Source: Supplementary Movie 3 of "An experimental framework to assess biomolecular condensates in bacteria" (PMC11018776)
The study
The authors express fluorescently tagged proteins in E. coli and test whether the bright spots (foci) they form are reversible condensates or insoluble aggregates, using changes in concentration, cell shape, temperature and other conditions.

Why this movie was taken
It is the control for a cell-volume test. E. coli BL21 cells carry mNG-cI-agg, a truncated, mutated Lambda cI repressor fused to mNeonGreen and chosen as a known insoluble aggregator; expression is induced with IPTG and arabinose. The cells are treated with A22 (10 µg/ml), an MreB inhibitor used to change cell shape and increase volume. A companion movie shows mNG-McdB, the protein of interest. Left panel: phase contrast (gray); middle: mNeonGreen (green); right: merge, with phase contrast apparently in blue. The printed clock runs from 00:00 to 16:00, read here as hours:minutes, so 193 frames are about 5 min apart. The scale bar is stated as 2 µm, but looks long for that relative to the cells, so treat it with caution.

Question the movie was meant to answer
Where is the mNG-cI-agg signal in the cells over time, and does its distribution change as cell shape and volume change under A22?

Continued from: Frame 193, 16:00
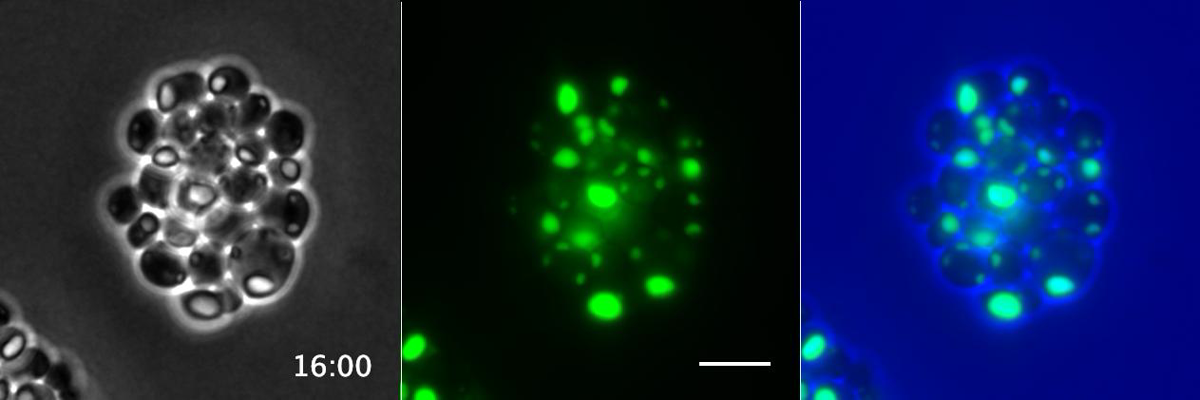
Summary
E. coli rods make mNG-cI-agg while A22 blocks MreB, the guide for side-wall synthesis. At 00:00 four rods show almost no signal. Foci emerge from about 01:00, at poles and along the cell length, and grow into refractile inclusions, probably by capturing newly made protein. The isolated cell, without detectable signal, swells and lyses around 03:00, probably from wall failure.

The other three widen and round up but keep dividing: seven cells by 04:00, eleven by 06:00, about eighteen by 08:20. Septa often close beside inclusions, so one sister inherits the deposit and the other gets little.

Division then slows without stopping: single divisions finish by 10:45, 11:30 and 12:45 and two more by about 13:35, giving about 23 cells. Fluorescence rises throughout, and most deposits keep growing. An abrupt shift at 14:40–14:45, from a cell tipping over or lysing, leaves its inclusion compact. By 16:00 most cells are rounded, with compact inclusions and scattered smaller foci.

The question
The mNG-cI-agg signal sits mainly in compact foci, first polar or along the rods (02:00), then as inclusions against the envelope of rounded cells (06:00, 10:45, 16:00). Its distribution changes through growth, inheritance, new foci and cell movement, but no established focus clearly dissolves. The best single test is the large undivided lower cell: its projected area roughly doubles from 07:55 to 16:00, and its inclusion grows over that time. Central haze arises as sharp inclusions lose focus and phase contrast together (05:05–05:45, 07:30–08:45); the compact focus appearing there at 15:00–15:10 suggests blur explains much of it.

In the companion mNG-McdB movie, also under A22, foci form by 03:00, but the rounded cells fill with diffuse fluorescence by 12:00–16:00. Here most cell bodies stay dark around their inclusions, as expected for an aggregator.

The movie answers location clearly, and the volume question only partly. Persistence fits insolubility, but foci form while shape is already changing, synthesis outpaces growth late on, several deposits clip the display, and soluble protein is not measured. An A22-free control and stopped synthesis are needed.

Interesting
Unequal inheritance leaves small, inclusion-filled cells beside sisters with little aggregate (04:00–07:55, 10:45, 12:45, 13:25). Deposits may simply be too bulky to cross the septum, or may bias its placement. I am fairly sure of the inheritance, unsure of the cause. Tracking lineages with FtsZ and nucleoid markers would test this, as would comparing daughter growth rates.

Daughters left without a visible focus later gain their own: faint spots grow gradually from about 14:15 in the outer daughter of the 12:45 division and from about 14:45 in the dark left-hand daughter. Absence of a large inclusion may leave protein free to nucleate new ones. I am moderately sure they form in place, less so for the focus that appeared abruptly near 06:30, which may have moved into focus. Photoconverting old protein would separate new assembly from inherited seeds.

Two foci sit almost touching inside one daughter from 12:45 to 16:00 without fusing, which a liquid would probably not do. I am moderately confident, since they could be separated in depth; three-dimensional imaging or photobleaching would decide.

Rounded cells still divide after thirteen hours in A22, so septation does not require normal rod shape here. Whether MreB stays inhibited is unknown, as A22 could weaken or cells adapt. I am confident of the divisions. Fluorescent MreB, fresh A22 and uninduced cells would test this and show whether aggregate burden slows growth.

